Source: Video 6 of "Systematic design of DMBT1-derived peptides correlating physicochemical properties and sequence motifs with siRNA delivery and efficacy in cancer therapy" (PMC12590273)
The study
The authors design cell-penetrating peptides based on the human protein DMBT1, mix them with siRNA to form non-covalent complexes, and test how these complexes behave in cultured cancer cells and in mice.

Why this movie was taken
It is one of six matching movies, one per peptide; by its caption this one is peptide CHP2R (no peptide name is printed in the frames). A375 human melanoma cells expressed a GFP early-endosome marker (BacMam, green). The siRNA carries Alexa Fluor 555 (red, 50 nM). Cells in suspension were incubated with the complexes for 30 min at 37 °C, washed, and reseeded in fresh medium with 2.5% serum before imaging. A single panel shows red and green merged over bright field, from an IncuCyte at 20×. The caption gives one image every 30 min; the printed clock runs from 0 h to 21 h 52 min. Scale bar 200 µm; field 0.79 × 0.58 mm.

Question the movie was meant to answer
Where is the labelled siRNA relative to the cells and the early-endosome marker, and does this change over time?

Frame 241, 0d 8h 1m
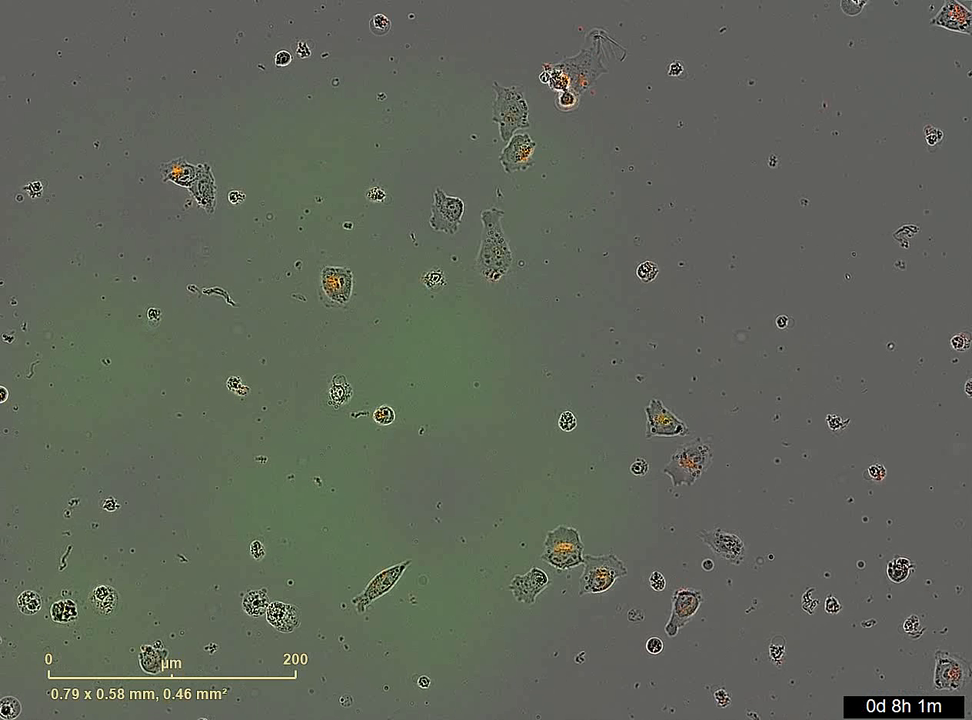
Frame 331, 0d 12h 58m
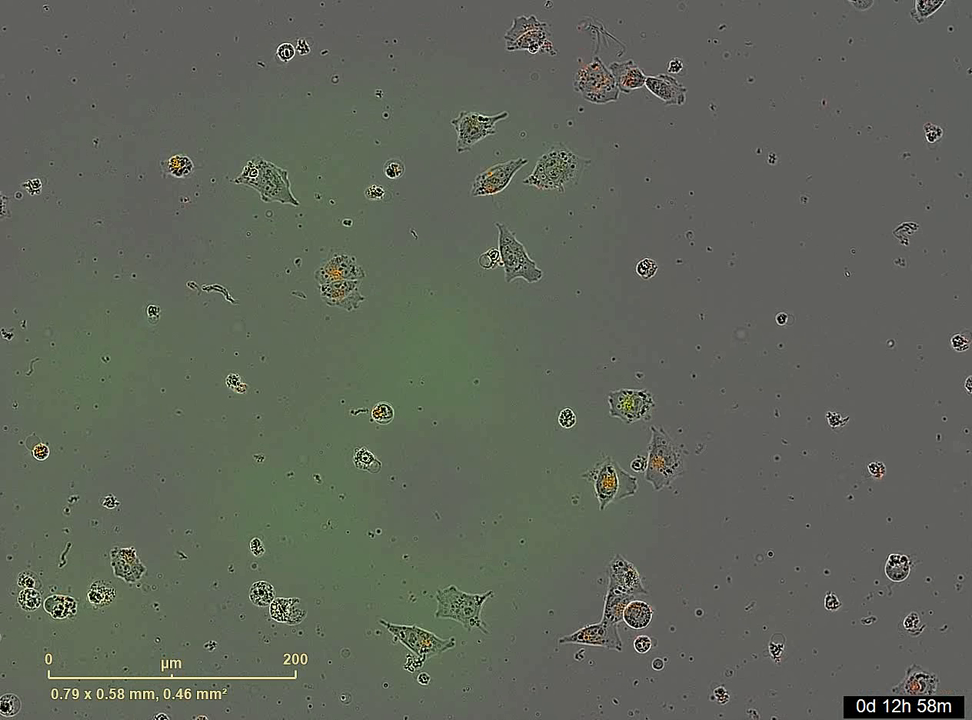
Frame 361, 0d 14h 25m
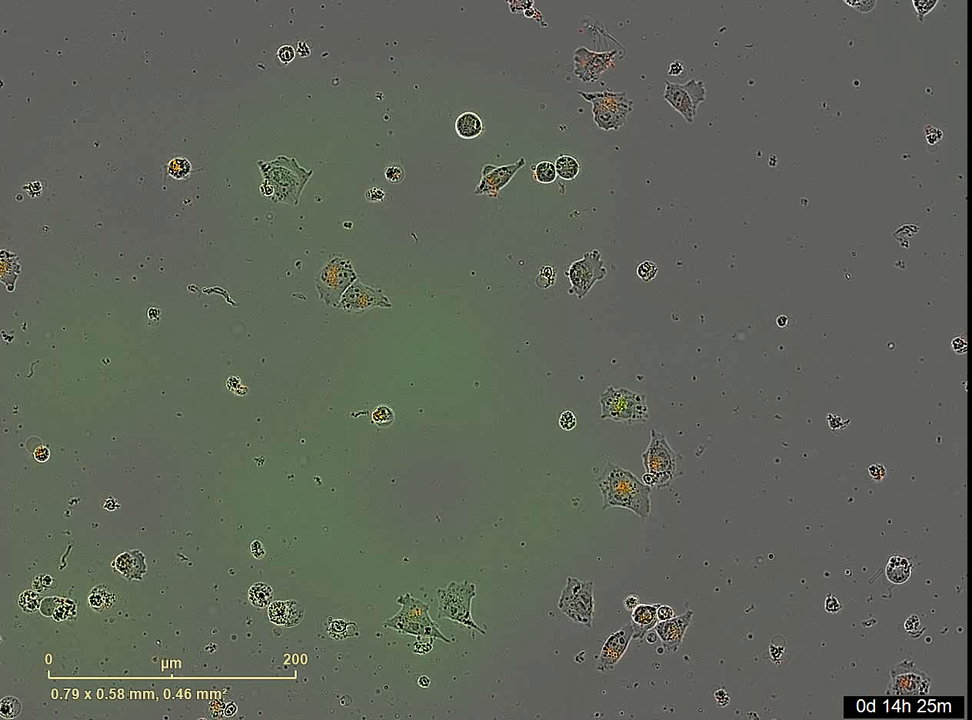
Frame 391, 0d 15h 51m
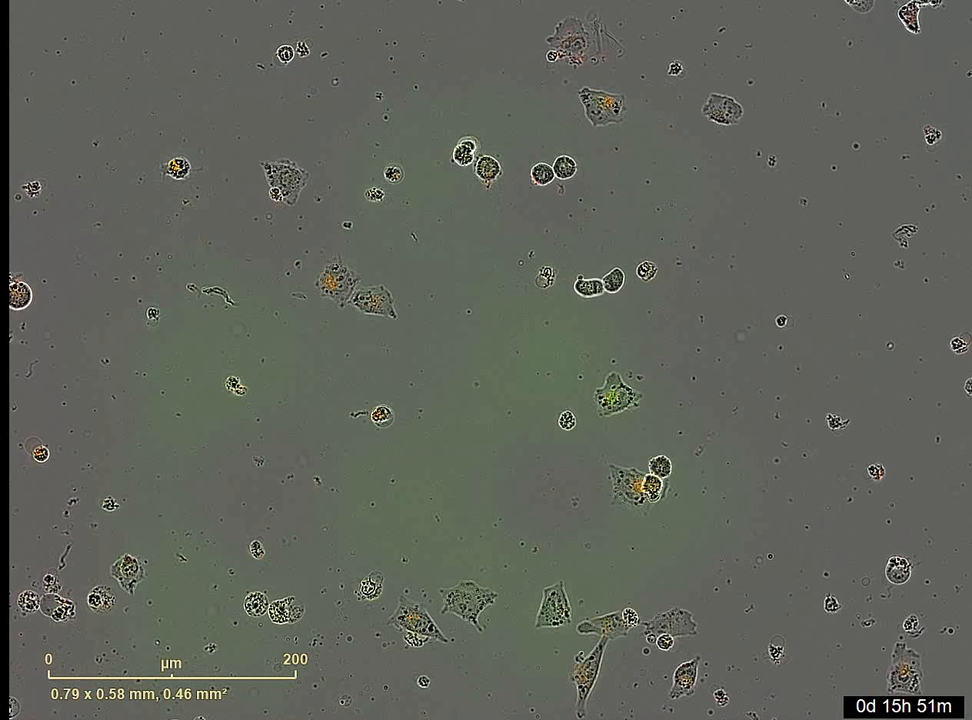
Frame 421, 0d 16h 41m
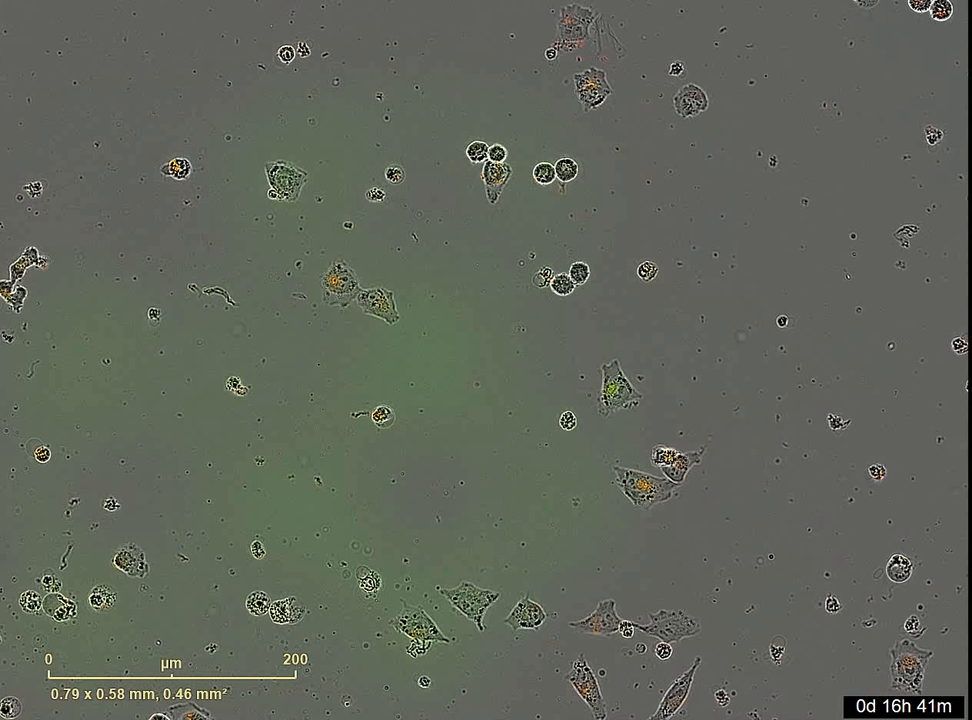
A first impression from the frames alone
GFP-channel signal builds up late on existing siRNA stores, without an obvious separate endosome population. Frames: at 0 h the siRNA stores have little GFP-channel signal. It appears from about 6 h 28 min in one cell, and by 21 h 52 min it overlaps most larger stores (earlier count: 0 of 18 or so clusters above half the Alexa 555 strength at the start, 6 of 18 at 14 h 25 min, 16 of 20 at the end). It moves with cells, unlike the haze. Knowledge: a working early-endosome marker should also label scattered peripheral endosomes, and cargo from a 30-min pulse normally leaves early endosomes within about an hour. Inference: overlap that grows many hours after the pulse runs opposite to simple trafficking. Options are late BacMam expression, early-endosome identity retained or regained on stalled peptide-siRNA compartments, GFP-fusion delivered to degradative compartments, or autofluorescence. The earlier comparison found a similar rise in the HE25 and HCRRGD movies, so it is probably not specific to CHP2R.

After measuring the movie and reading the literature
Late green on siRNA stores is probably reporter-related
Green signal does build up over 22 hours on red siRNA clumps inside melanoma cells, but green-only patches also become more frequent in all six movies, including one with almost no visible siRNA, so a slowly brightening reporter or the cells' own glow is a likelier cause than siRNA returning to early endosomes; the decisive control wells are not shown.

The cause cannot be tested here: no untransduced or siRNA-free well, and no raw channels, are available. What follows separates what is seen from what is inferred.

Seen. After a 30-min pulse of CHP2R-siRNA complexes, A375 cells carry juxtanuclear red stores that turn from orange to yellow over 22 h. Median green/red rises from 0.14 to 0.61, with stores above 0.5 going from 0 of 19 to 15 of 19; green rises about fourfold and red is roughly constant. The highlighted cell climbs from about 0.3 to 1.2 between 4 and 13 h and levels off, but it is one unusually green cell; ordinary stores drift up from the first hours. The rise repeats with HE25, SREP4R, HR25 and HCRRGD, so in 5 of 6 movies. It is not specific to CHP2R.

A second count asks whether green also rises without red. Green-dominant objects increase in 6 of 6 movies, most in TDHR, where almost no siRNA is visible (0 to 22; CHP2R only 0 to 4), also per cell area. The red in TDHR's objects matches leak from a bright green object. Part of the late green therefore needs no visible siRNA.

Against a fully siRNA-independent cause: most late green in the siRNA-bearing movies still lies on red (41 of 45 objects in CHP2R), green gain scales with red in 5 of 5, and the median green of low-red cell pixels barely changes. TDHR may hold siRNA below visibility. Three static objects gained green and two low-haze ones did not.

Position matters as well. Stores in the stationary green haze look yellower, and all four late green-dominant CHP2R objects lie there. But CHP2R stores outside the haze rise from 0.11 to 0.51, so haze does not create the trend.

Inference. BacMam GFP accumulating, or autofluorescence growing, in the perinuclear region is the simplest reading (about 65%). Regained early-endosome identity is possible (about 10%). Blocky colour prevents judging whether a separate endosome population is missing.

The paper partly contains this: Fig. 8B shows CHP2R whole-image Pearson rising slowly from about 0.14 to 0.3, described as minimal plateauing colocalisation, without discussing late marker appearance. The full supplement lists no endosome imaging. Pearson is a poor guide: HE25 has r 0.83 in the movie at 0 h with barely green stores. The nearest other opened paper shows overexpressed endosome markers creating false overlap.

Verdict: solid observation, probably reporter or autofluorescence timing, useful mainly as a caution about Fig. 8B.

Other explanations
1. Early-endosome identity retained or regained on stalled siRNA compartments (about 10%). For: green scales with red and most late green sits on stores (41 of 45 in CHP2R). Against: green-dominant objects also rise in 6 of 6 movies, most in TDHR; gradual over about 20 h; compartment identity not tested.
2. GFP fusion gathered in degradative compartments with the siRNA (about 12%). For: juxtanuclear position and scaling with red; LAMP1 overlap at 24 h for HE25 (0.50) and SREP4R (0.63). Against: CHP2R only 0.34; GFP is usually dimmed in acid lumens (established knowledge). Untested.
3. Bleed-through, display or haze artefact alone (about 13%). For: ratio depends on haze; all 4 late green-dominant CHP2R objects and 9 of 10 in SREP4R lie in haze; free late HE25 clumps in haze look yellow (about 0.50) and one outside stays red (0.06), from only about 3 distinct clumps. Against: CHP2R stores outside haze rise 0.11 to 0.51; HCRRGD's 6 late green-dominant objects are all low-haze and TDHR's split 9 and 9; store red does not rise.
4. Red dye loss. Rejected as main cause in CHP2R; contributes in HE25, where red falls 55 to 37.

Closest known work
Nearest opened: PMC12590273, same data. Fig. 8B already plots a slow rise for CHP2R. Left as new: the store-level green/red rise in 5 of 6 movies, the green-dominant rise in 6 of 6, and the haze dependence; all are cautions, not new biology.
PMC3187819 (passages opened): CADY peptide-siRNA in HeLa, 20-120 min, no overlap with antibody-stained Rab5. Same class of question; short times, endogenous marker.
PMC13102219 (passages opened): overexpressed tagged Rab11 and LAMP1 form a shared compartment absent at endogenous levels. Same caution; different Rab, no siRNA, no time course.
PMC3471854 (search abstract only): green autofluorescence and need for negative controls, in Leishmania.
PMC5501680, PMC5560749 (search abstracts only): pathogen vacuoles keeping early-endosome Rabs, the analogue of retained identity.
Eight searches returned no paper describing this late rise on peptide-siRNA stores.

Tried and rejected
Red loss as sole cause: rejected for CHP2R. Pure haze artefact: low-haze stores rise too. Repeated frames: each image is held 30 frames, not a splice. Automatic 'free clump' class: about 3 distinct late clumps, no matched early ones in haze, weak support only. Median green of low-red cell pixels: barely changes even in TDHR, where green objects are countable, so insensitive; still listed as evidence against. Separate peripheral endosome population: not measurable with blocky colour. Proposed controls that cannot be run: unmerged channels, untransduced cells, siRNA-free cells, marker stains.

